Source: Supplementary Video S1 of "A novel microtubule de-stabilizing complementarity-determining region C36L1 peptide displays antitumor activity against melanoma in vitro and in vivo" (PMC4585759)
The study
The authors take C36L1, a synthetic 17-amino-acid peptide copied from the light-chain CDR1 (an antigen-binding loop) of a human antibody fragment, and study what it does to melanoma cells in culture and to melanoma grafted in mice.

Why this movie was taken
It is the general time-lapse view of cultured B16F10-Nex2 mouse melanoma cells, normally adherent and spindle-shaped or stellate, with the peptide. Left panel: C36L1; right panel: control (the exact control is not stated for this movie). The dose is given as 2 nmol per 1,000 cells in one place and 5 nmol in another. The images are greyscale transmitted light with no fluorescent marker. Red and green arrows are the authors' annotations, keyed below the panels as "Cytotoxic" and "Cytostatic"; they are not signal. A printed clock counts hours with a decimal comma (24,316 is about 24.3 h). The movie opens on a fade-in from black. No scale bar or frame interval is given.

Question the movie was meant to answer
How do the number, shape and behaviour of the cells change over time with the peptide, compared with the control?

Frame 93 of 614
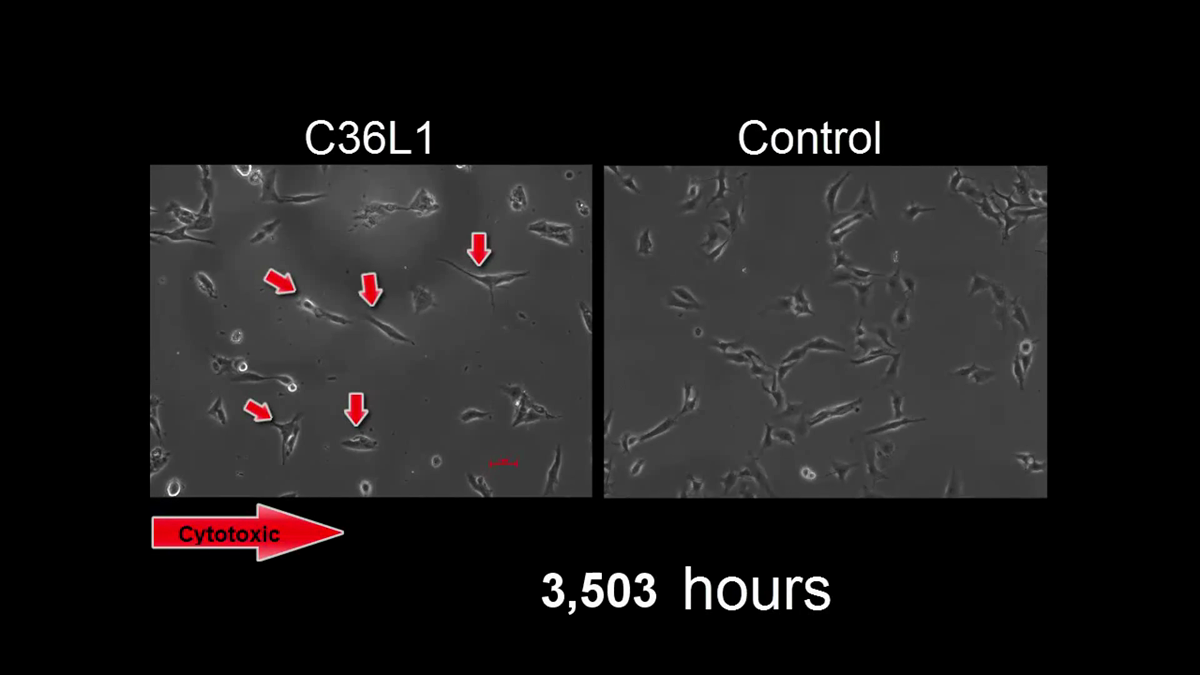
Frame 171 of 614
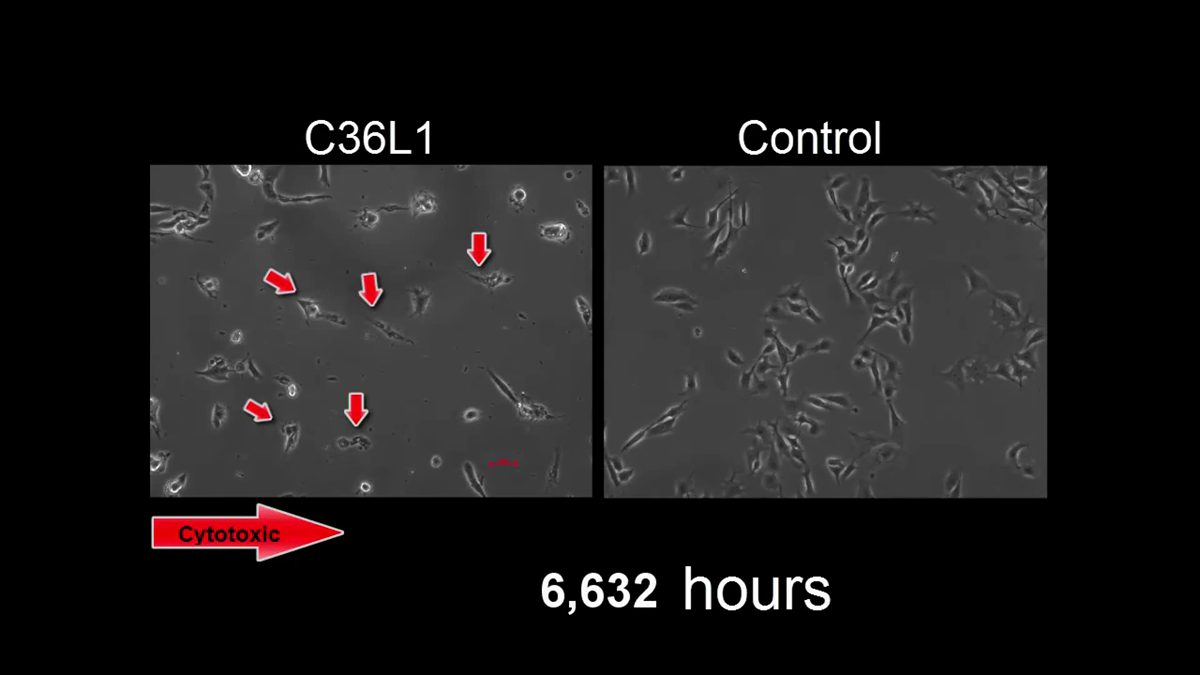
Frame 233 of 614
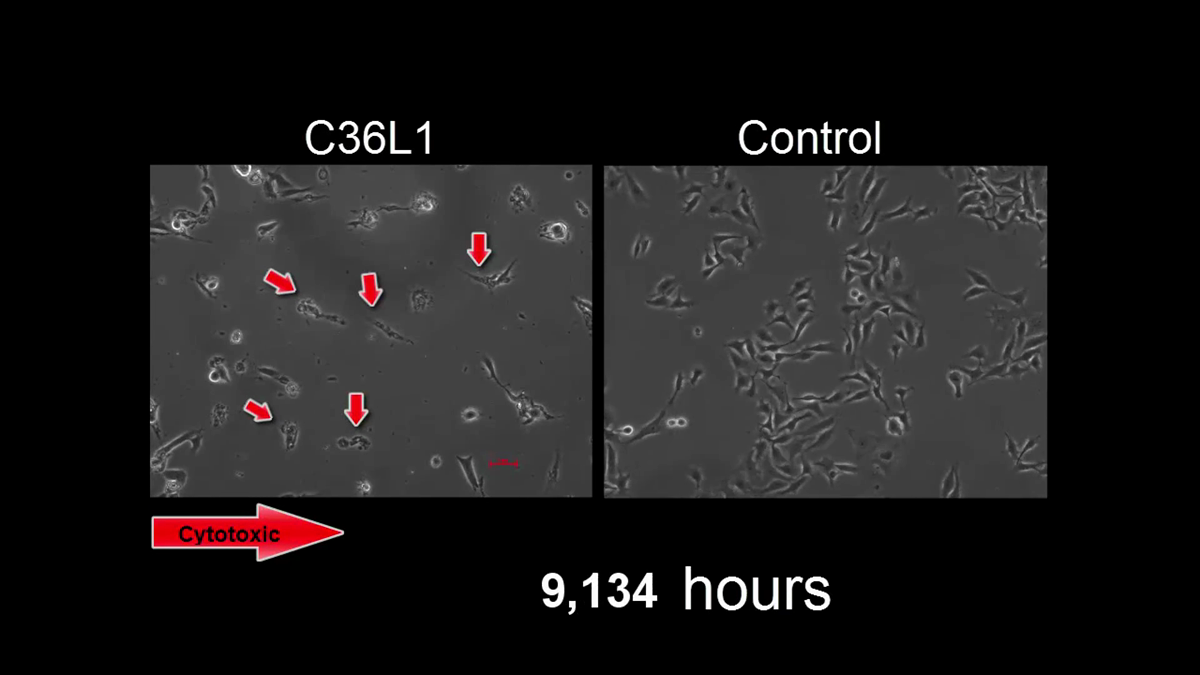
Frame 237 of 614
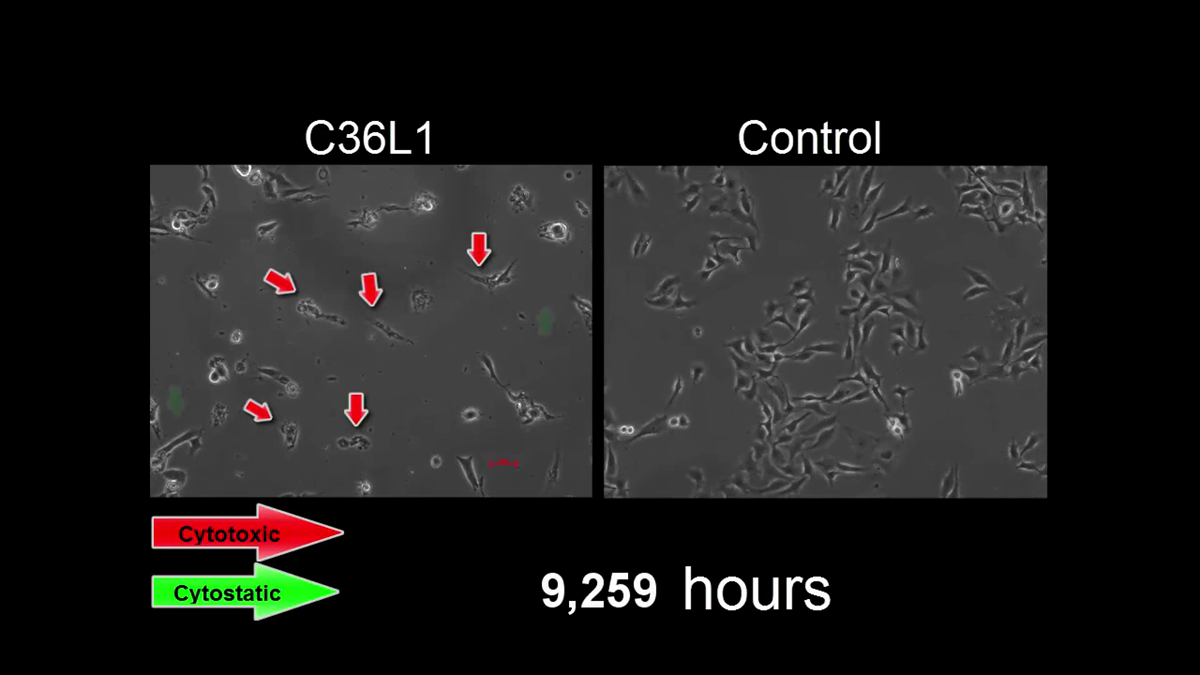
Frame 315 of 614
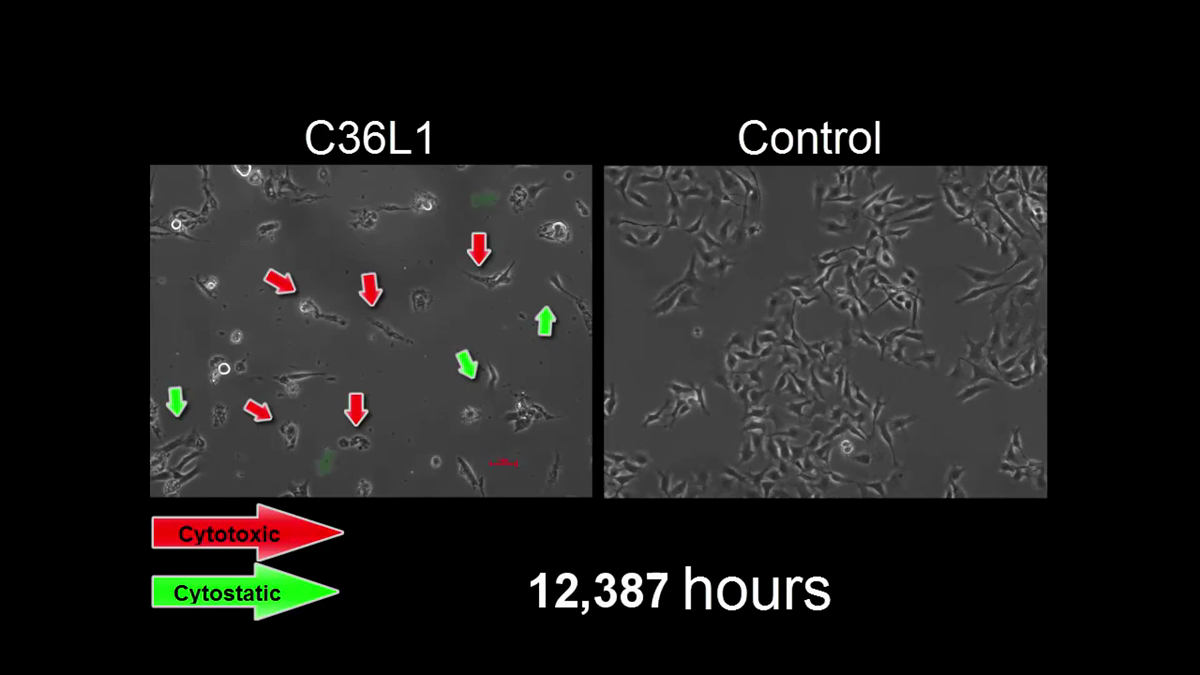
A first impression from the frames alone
Treated cells may be allowed one division and then stop. The notes place clear treated divisions at about 1, 5 and 8.2-8.5 h, with no certain daughters later. Control expansion of about three doublings implies an apparent cycle of about 8 h on the printed clock. The treated divisions therefore fall within about one control cycle, and no daughter is seen to divide again. This fits cells already committed when exposed finishing one mitosis and then failing to re-enter the cycle, although slow peptide accumulation or death of daughters could give the same pattern. It is a more specific prediction than general slow growth.

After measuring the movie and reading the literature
A treated daughter cell does divide again
The idea that peptide-treated melanoma cells are allowed one division and then stop is contradicted by one clearly followed daughter (1 confirmed and 1 probable of about 12 daughters, the other 10 dying or freezing first), which split in two at about 20.6 hours, some 12 hours after the division that made it.

First, what could not be tested: there is one treated field, no DNA or spindle marker, no replicate, no washout, and no reliable live-cell count, so neither division rate nor mechanism is established.

The first reader proposed that C36L1-treated melanoma cells finish one mitosis and never divide again. This rests on two statements: treated divisions fall early, and none follow.

The first holds. I found six early divisions, four clear and two likely, between 1.1 and 8.5 h. Of their roughly 12 daughters, 10 soon became blebbed, shrivelled or motionless, so they could not show whether a second division was forbidden. By 12.5 h about ten sites still move.

The second fails. One daughter of the 8.2 h division crawls away, returns beside a dead cluster and can be followed to 20.3 h. A bright cleft crosses it at frame 519 and two dark bodies are present at frame 521. A line profile has one minimum at each sampled frame from 485 to 519 and two from 521 to 601. That is a second-generation division about 12.3 h after the first, the event the reader said would refute the idea. Against it: rounding is incomplete, the first cleft is faint, and the two bands blur after about frame 585. A hidden neighbour emerging is the main alternative, about 15%.

Other late events agree but are weaker. One cell splits at 21.4 h, with unknown history. One ring-shaped daughter probably becomes two bodies near 14.8 h, with ambiguous lineage and only about 6 h since the previous division. One cell rounds at about 18.9 h, is briefly two-lobed and re-spreads as one. Failed cytokinesis or slippage is inference from shape; the control comparison is a single mitosis of about half an hour.

The '8 h cycle' argument is soft: control counts give 2.4 to 3.2 doublings in 24 h.

The source paper calls the movie cytotoxic and cytostatic and reports G2/M enrichment at a lower dose and tubulin destabilisation; I found no lineage analysis. The nearest opened paper already describes daughters that divide again, die, or re-adhere after failed division in other tubulin inhibitors. The other four movies cannot test it.

Conclusion: early divisions are real; the one-division rule is contradicted by one clear daughter and one probable one of about 12; why the rest stop is mostly that they die or freeze. What remains is an ordinary antimitotic pattern in very few cells.

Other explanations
(a) One division allowed, then arrest (the reader's): under 5% as a rule for all cells. Its own refutation criterion is met by 1 clear daughter. A weaker form, that most daughters do not divide again, is true here (10 of 12), but those daughters died or froze, so arrest is not shown.

(b) Few live cells explain why late divisions look rare: likely a large part (about 70%), compatible with the best explanation.

(c) Slowed cycle in survivors: compatible (about 50%). One interval, about 12.3 h, against a rough 7.5-10 h; the probable second interval, about 6 h, points the other way.

(d) Peptide loss or recovery allowing late divisions: about 25%; no washout or re-dosing.

(e) The 519-521 event is a hidden cell emerging: about 15%. Against it, the cleft appears inside one body and both products appear at once on either side of the former minimum.

(f) Movie artefact: unlikely; the panel is registered and repeats are brief duplicates about every 50 frames.

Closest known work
Nearest, PMC5386718 (opened at passages): HeLa cells in tubulin-polymerisation inhibitors by time-lapse. At 50 nM ATI 10 most divide aberrantly, some daughters die, and a significant fraction re-enter the cycle and divide abnormally again; others re-adhere after failed division. Same: mixed fates, second division, failed division. Differs: HeLa, small molecules, DNA and tubulin labels, many cells. What is left as new is only that 1-2 C36L1-treated mouse melanoma daughters do the same.

PMC5711930 (opened at passages): slippage and later fates with eribulin or paclitaxel; cites nocodazole cells entering second and third mitoses without dividing.

PMC3006339, PMC6274067, PMC10602348 (search abstracts only): slippage versus death, tetraploid arrest after slippage, multipolar divisions.

PMC4585759 (source, opened): G2/M arrest by C36L1; no single-cell fates found.

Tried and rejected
Automatic bright-spot counting as a mitosis detector: rejected, dead bright cells dominate the treated panel. Area fractions of the motion map: not used, because that crop included a strip of the control panel and the arrows; only the map positions were used. First 'right panel' crop was offset, counts discarded and panel recropped. Automatic dark-body counts over-count halos at low density; rough bound only. Lower-left cluster (0-60, 255-328) not resolved well enough to count. Division rate per live-cell-hour not attempted. Control mitosis duration rests on 1 cell, so prolonged mitosis in treated cells is not established.

